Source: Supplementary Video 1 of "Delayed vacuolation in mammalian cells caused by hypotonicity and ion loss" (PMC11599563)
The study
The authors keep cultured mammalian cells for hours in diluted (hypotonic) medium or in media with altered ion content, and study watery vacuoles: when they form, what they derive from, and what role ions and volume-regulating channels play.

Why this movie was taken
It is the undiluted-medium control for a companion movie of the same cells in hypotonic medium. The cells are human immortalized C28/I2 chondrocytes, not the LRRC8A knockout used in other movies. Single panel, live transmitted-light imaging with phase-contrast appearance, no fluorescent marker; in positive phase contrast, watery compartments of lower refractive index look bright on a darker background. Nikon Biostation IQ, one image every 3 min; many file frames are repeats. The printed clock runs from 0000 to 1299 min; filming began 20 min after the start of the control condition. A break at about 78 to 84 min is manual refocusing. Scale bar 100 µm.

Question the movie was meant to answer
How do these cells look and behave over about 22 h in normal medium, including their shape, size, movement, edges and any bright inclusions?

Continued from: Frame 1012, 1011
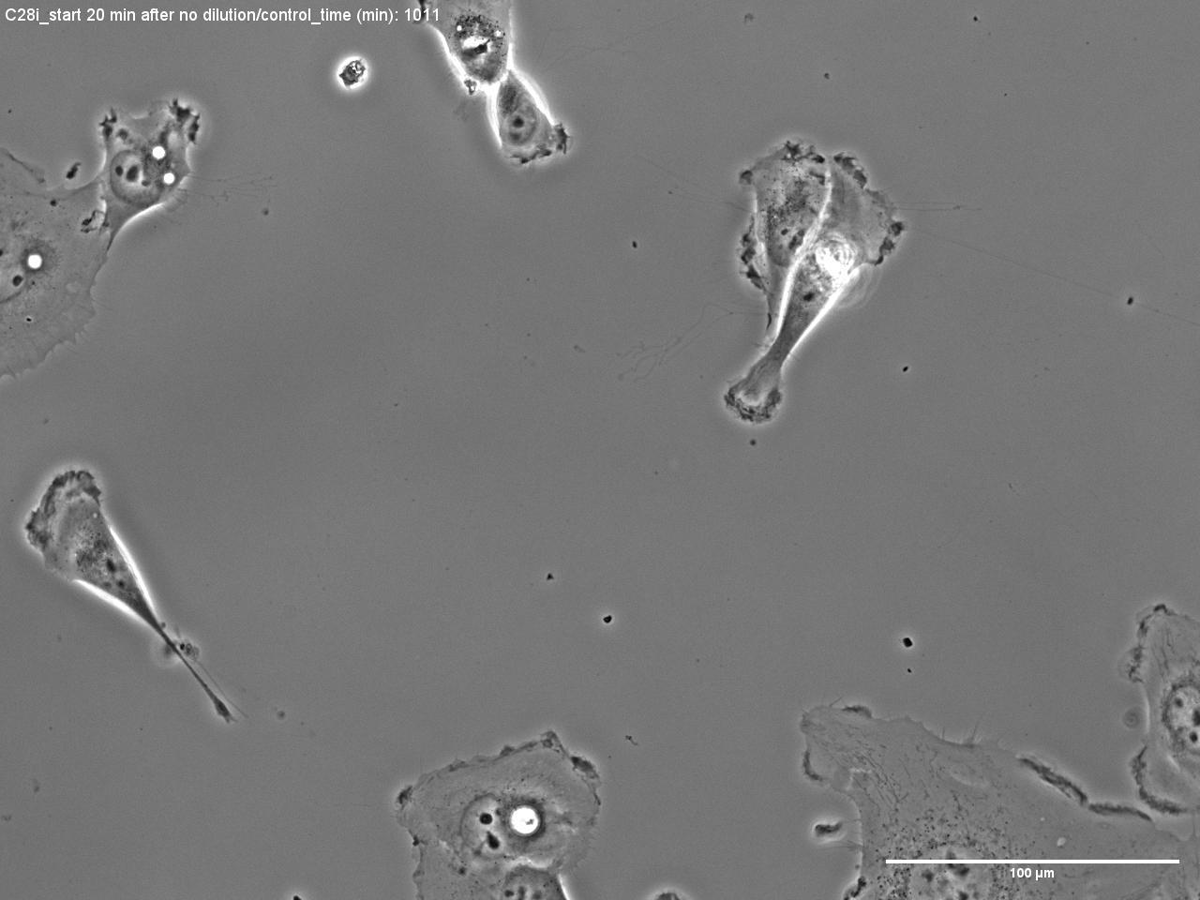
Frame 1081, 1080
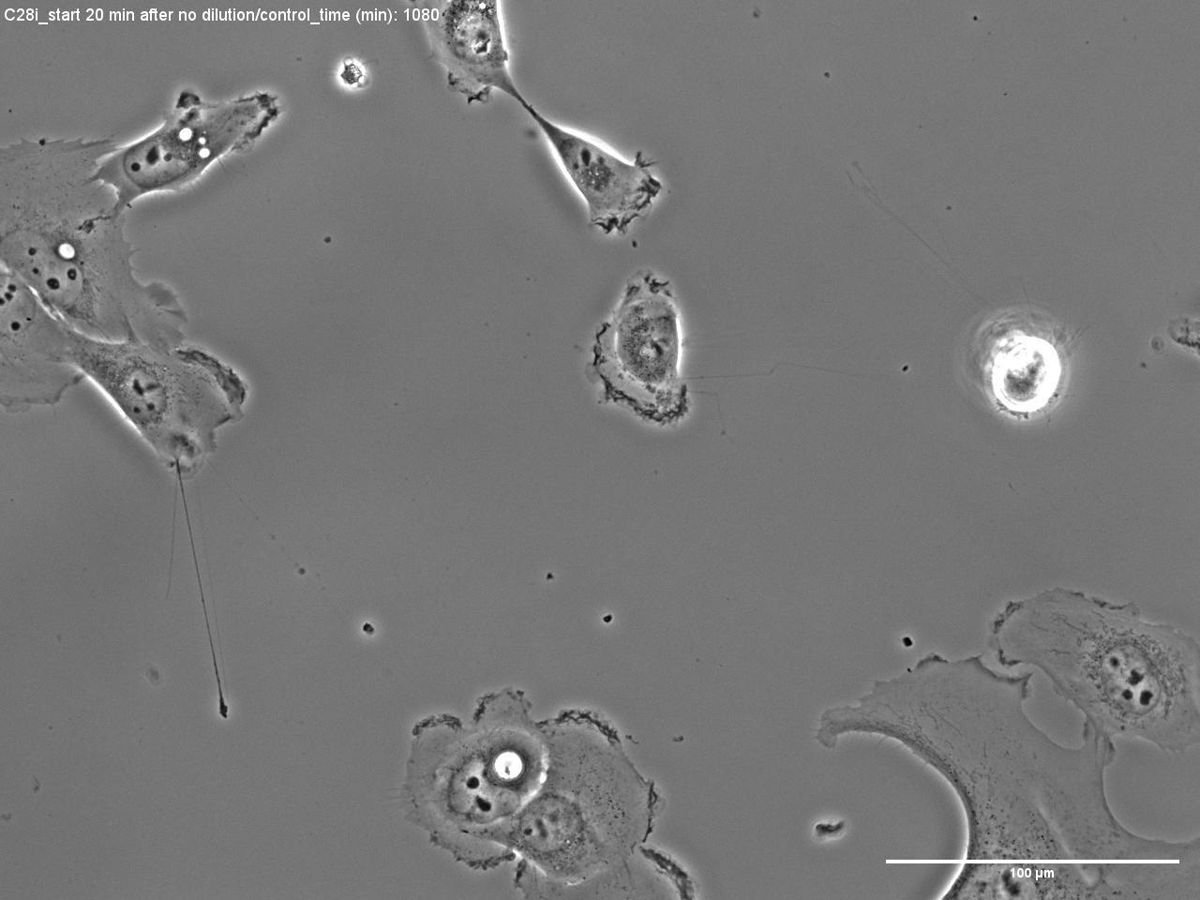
The cell carrying the corpse loses its spread form and rounds up. It separates from its follower between 1023 and 1047 min and still migrates at 1058, with a ruffled front and a narrow tail. By 1069 the tail has retracted and the body is refractile above a small remaining lamella; by 1080 it is one sphere about 30 µm across, leaving fine strands behind. Adhesion loss and cortical contraction probably drive this. Mitotic entry, detachment and death all remain possible, and the sphere's halo hides the corpse, so uptake is still unproven.

The cell that broke from the lower group turns back and joins the vacuolated cells by 1058. Its tail tip stays anchored while the tail thins to an 85 µm strand, and a lump on it draws into the body.

The upper pair pulls apart to a thin neck, and the large flat cell's margin becomes smoothly concave, both suggesting contractile tension between anchored points. The vacuole in the bottom cell has stopped growing and stays about 9 µm wide, its particle still moving inside, and there is no general swelling.

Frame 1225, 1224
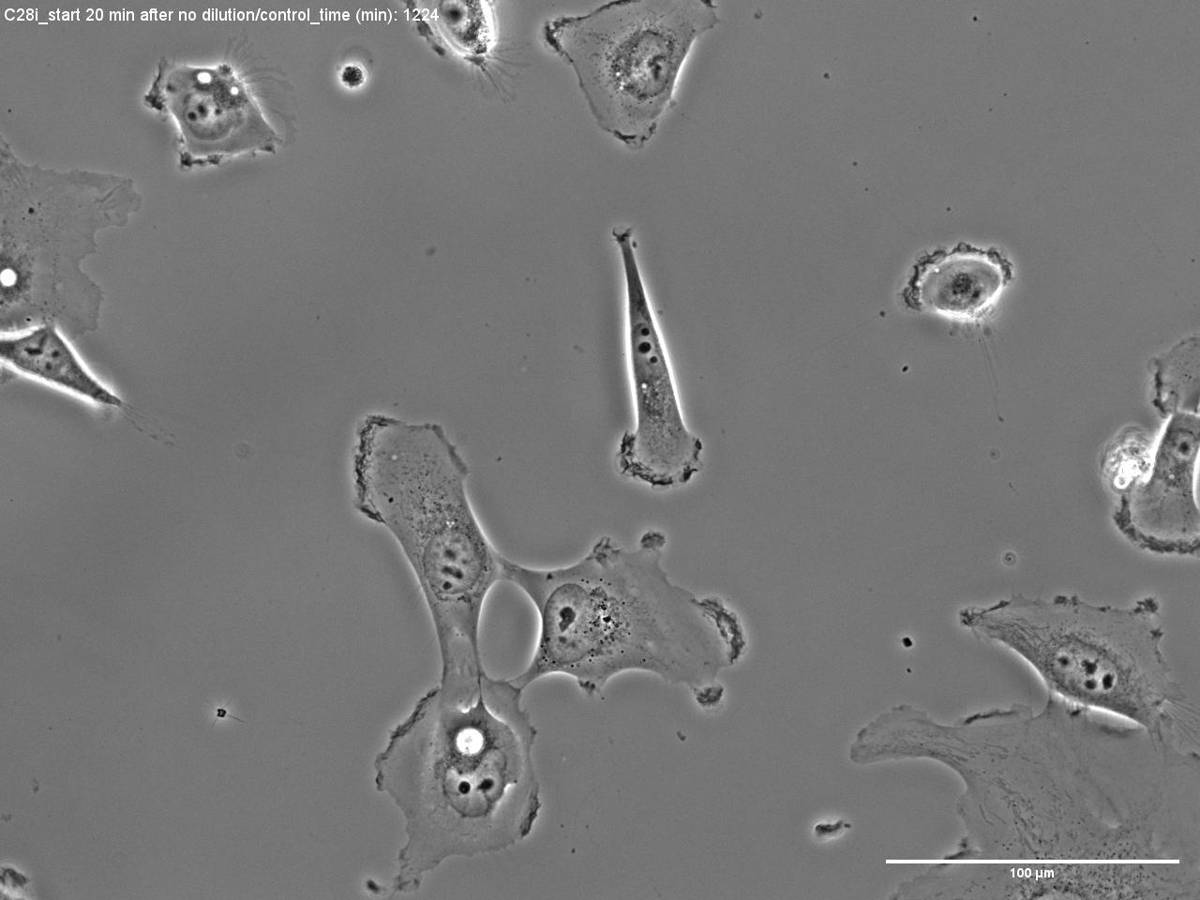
The corpse-carrying cell was entering mitosis, and it completes at least the main cleavage. It is still one sphere at 1110 min, furrows at 1113 and is two bodies by 1116–1119, about 35 min after rounding. Spiky margins show by 1128 and ruffled lamellae by 1152. The daughters draw out a thin neck by 1200 and are apart by 1206, one later trailing fine fibers. During cleavage the granular corpse separates clearly from both daughters as a body with its own halo, then stays on one daughter's edge. Firm surface attachment, or at most partial uptake, therefore fits better than complete engulfment. The load evidently did not block division.

The anchored tail's main strand is lost between 1092 and 1101 min, leaving its beaded tip on the substrate with only a very fine fiber still reaching the cell; adhesion at the tip probably outlasted the membrane strand. The upper pair parts by 1119; its lower member slides past the central cell and the two trade places before separating, one becoming a ruffle-fronted spindle.

At the bottom, a third cell joins, and the neighbors rearrange around the vacuolated cell. Its vacuole remains about 9 µm wide, and there is no general swelling.

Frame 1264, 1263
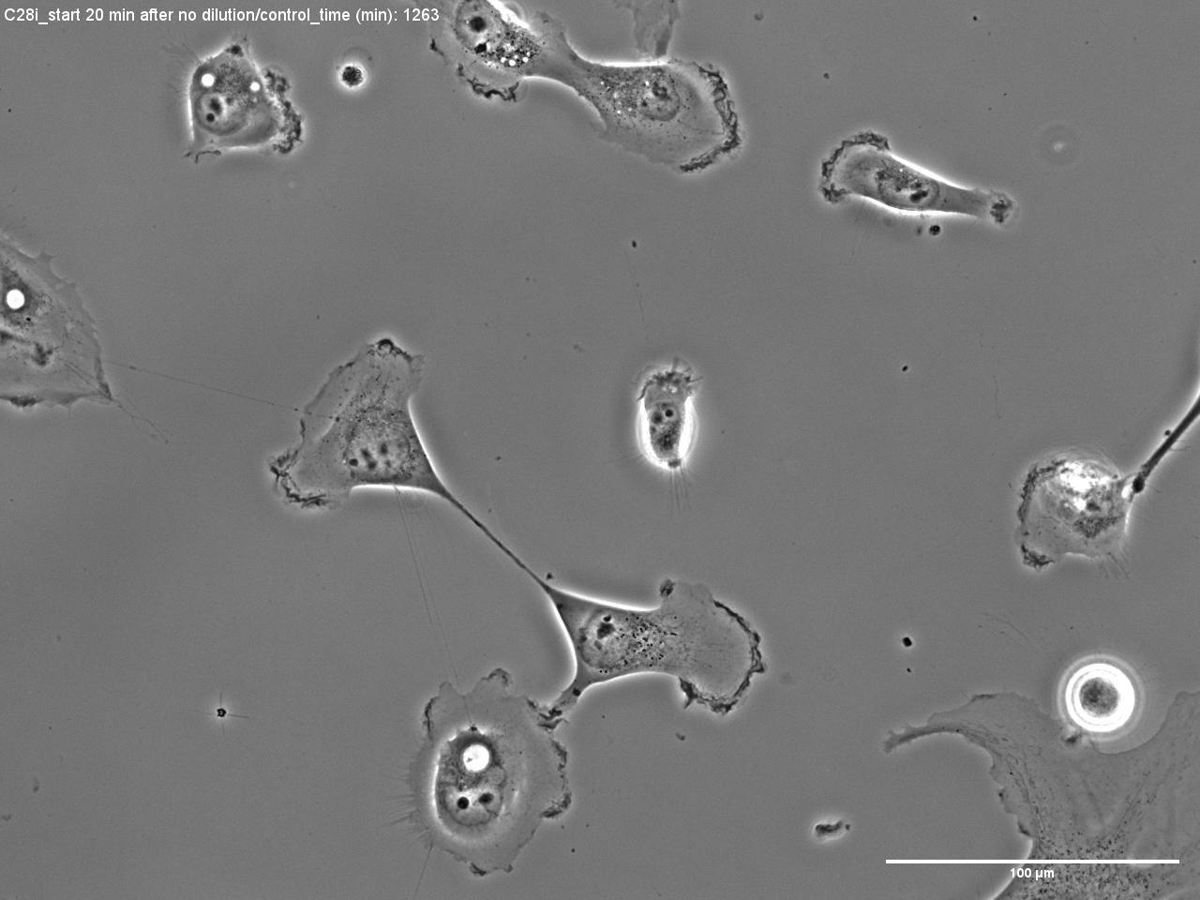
Another cell probably enters mitosis. The cell beside the large flat cell stays spread with clear nucleoli at 1231 min, retracts onto radial fibers by 1238, and is nearly spherical by 1245. This suggests rapid adhesion loss and cortical contraction. It remains uncleaved at 1263, so detachment is not excluded.

The ruffle-fronted spindle loses its rear hold between 1231 and 1238, recoiling into a compact body as stored tension is released. It then tries several protrusions without holding a stable front. In the lower group, the upper cell frees itself from the vacuolated cell by 1245, but its link to the central cell stretches to a thin strand. The vacuolated cell spreads more evenly, its vacuole still about 9–10 µm wide.

The corpse-bearing daughter pulls its neighbor's connection into a cord, while the debris shifts from its edge over its body; uptake remains unproven. At the top, two cells make contact; one shows several small bright inclusions, but its spreading may simply reveal them. No general swelling appears.

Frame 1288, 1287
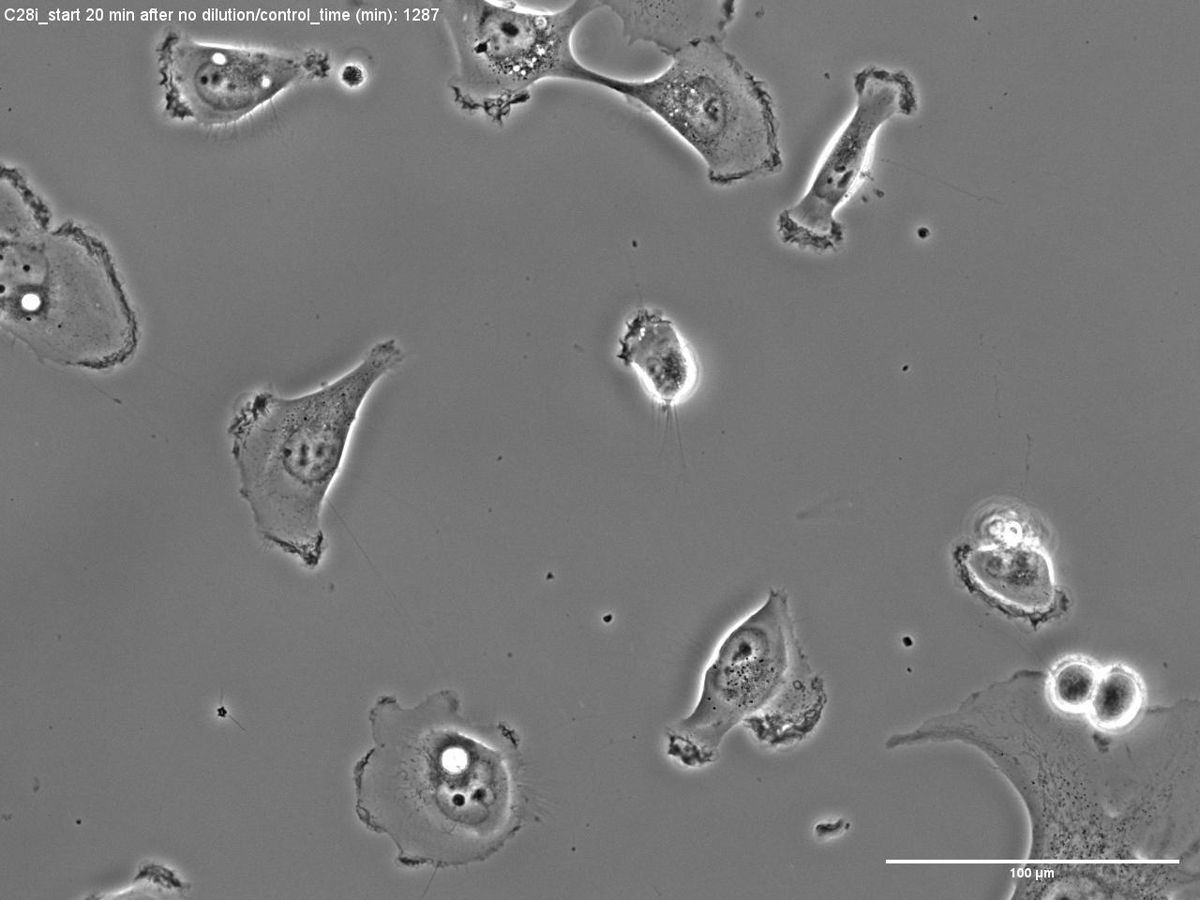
The rounded cell beside the large flat cell was in mitosis, and detachment alone no longer fits: it is one sphere through 1272 min, two-lobed at 1275 and two refractile bodies by 1278, about 30 min after rounding. Furrowing again takes only minutes, and the daughters have not yet respread.

Elsewhere, stretched links fail and the freed cells repolarize. The strand from the central cell parts by 1266, and the lower cell leaves the vacuolated cell by 1272, spreading into a broad ruffled fan. That front folds back by 1284 while a second protrusion grows at its side, suggesting actin assembly and adhesion shifting to a new pole. The upper right cell drops its tail by 1272, compacts, then extends ruffled ends on a nearly perpendicular axis.

The corpse-bearing daughter loses its cord by 1272 and crawls off. The debris bulges from its rear inside a halo, favoring surface attachment again. The vacuolated cell keeps its roughly 9 µm vacuole, and no general swelling appears.

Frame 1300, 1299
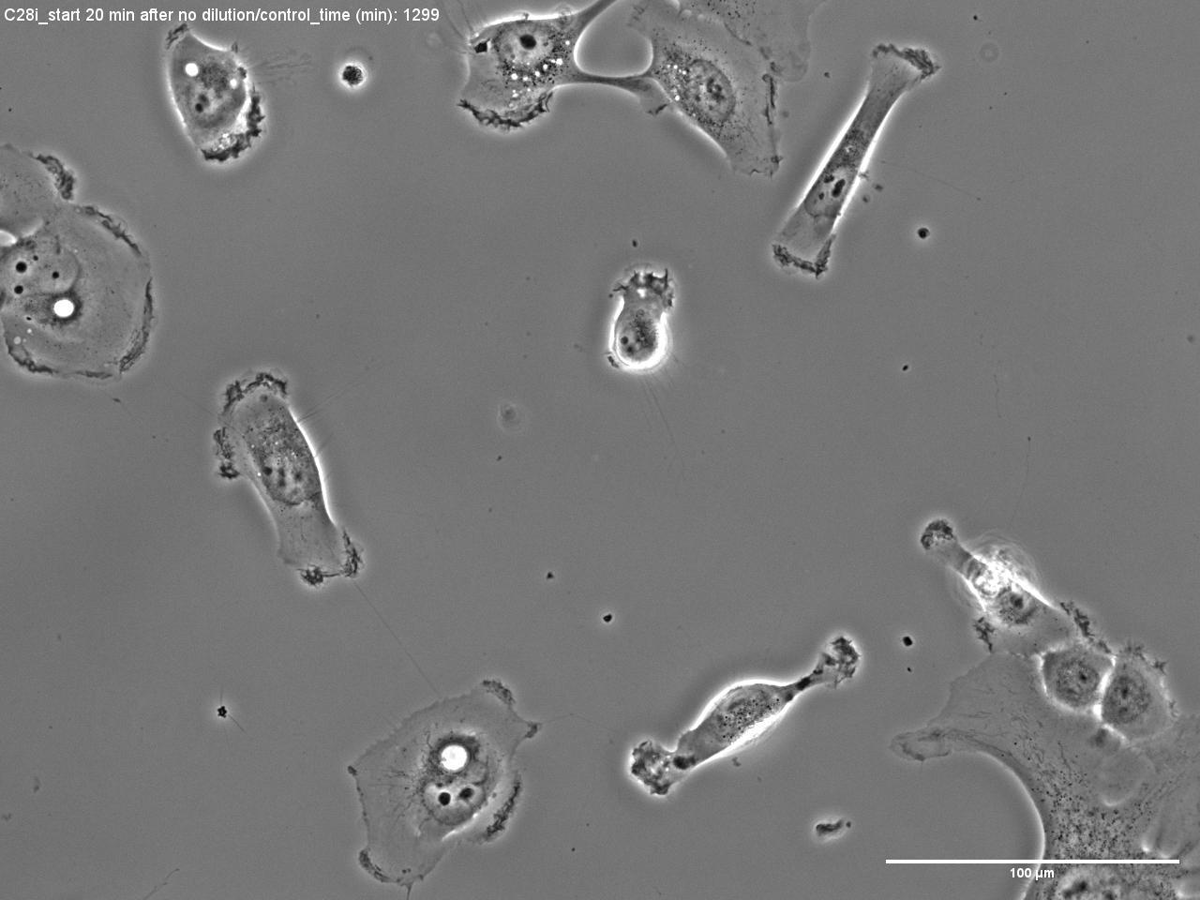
The new mitotic daughters restore adhesion quickly: still refractile at 1287 min, they show spiky margins by 1293 and lie flat with visible nuclei by 1299, about 24 min after furrowing. Falling cortical tension with renewed actin protrusion and adhesion again fits. The corpse-bearing cell reaches them and the large flat cell by about 1296, extending a second ruffled arm the opposite way. The debris shifts back over its body, so surface attachment remains favored.

Other cells keep changing polarity. The lower fan-shaped cell loses its side lamella and then its upper tail by 1296, becoming a spindle with competing ruffled ends. Two cells on the left also release tails between 1293 and 1296 and reshape, while the upper right cell stretches from about 60 to 80 µm.

The roughly 9 µm vacuole persists. Through 22 h of normal medium, then, these cells migrate, divide and ruffle without general swelling, and at least one of them has made a large vacuole from a speck; vacuoles alone do not signify dilution.

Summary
In undiluted medium, these chondrocytes stay adherent, crawl and divide for about 22 h. Actin-driven ruffles advance their fronts while rear adhesions resist, so tails stretch, snap and recoil, and freed cells choose new axes. Loose contacts break the same way: the original cluster opens from about 105 min, though cells repeatedly re-contact.

For mitosis, cells retract, usually round, and furrow about 25–55 min later, then respread, often within 15–25 min. This probably reflects rising then falling cortical tension. I saw at least eight divisions, six before 330 min and two after 1100 min; one probably gave three daughters. The vacuole-rich daughter of the first division instead rounds by 462 min, blebs from 474 and very probably dies; a neighbor reaches its remains by about 804 min, carries them, and divides at 1113–1119 min.

Low-index, probably watery compartments are of two kinds. Small ones appear behind ruffles and shrink within minutes, as macropinosomes do; perinuclear vacuoles last for hours, travel with their hosts and persist through division. Membrane source and ion fluxes are not visible here.

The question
The movie answers this clearly for shape, movement and edges. Cells are flat, polygonal to spindle-shaped, motile and ruffled (0000, 0351, 1011, 1299), rounding mainly for mitosis (0240, 0255).

It answers only partly for size. I saw no sustained general swelling, but spread area changes constantly and phase contrast does not measure volume; cells also leave view, and the first 20 min were not filmed.

Bright vacuoles occur in a minority of cells. The giant one, 13–19 µm across for most of the movie and longer when stretched, changes its outline as its host flattens or rounds, without steady growth, and passes whole to one daughter (0255), while the mother's smaller vacuole goes to the other. At least one large vacuole is new (0681, 1011). In the companion diluted movie, by contrast, nearly every cell holds many small vacuoles and cells migrate little. Number and spread through the culture, not mere presence, therefore mark dilution.

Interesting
First, a vacuole arises from a speck at about 549 min and grows to 5 µm by 675, 7.5 by 825 and 9 by about 1000, then holds steady, with a particle inside. Confidence in its growth is high. Macropinosomes in another cell shrink instead (0306), so some endocytic compartments may escape ion-driven emptying, known for macrophage macropinosomes (PMC9203271), or enlarge by fusion, as giant vacuoles do in detached cells with disrupted actin (PMC11542918). A fluid-phase dye with endolysosomal markers would show the source.

Second, two rounded cells yield five spread daughters, after one showed three lobes at 282 min (0285, 0351). One daughter appears to hold two nuclei by 516 min, and the cell with a lobed nucleus later makes the new vacuole. A tripolar division with one failed furrow is likely; confidence is moderate, because overlap hides lineage. Chromatin and membrane reporters would settle it.

Third, a living cell carries dead-cell debris for hours. During its division the debris sits outside both daughters with its own halo, and one keeps it (1224, 1299), so surface attachment or stalled uptake is likelier than complete engulfment; confidence is moderate to high. Confocal membrane imaging with pH-sensitive corpse labeling would test this.

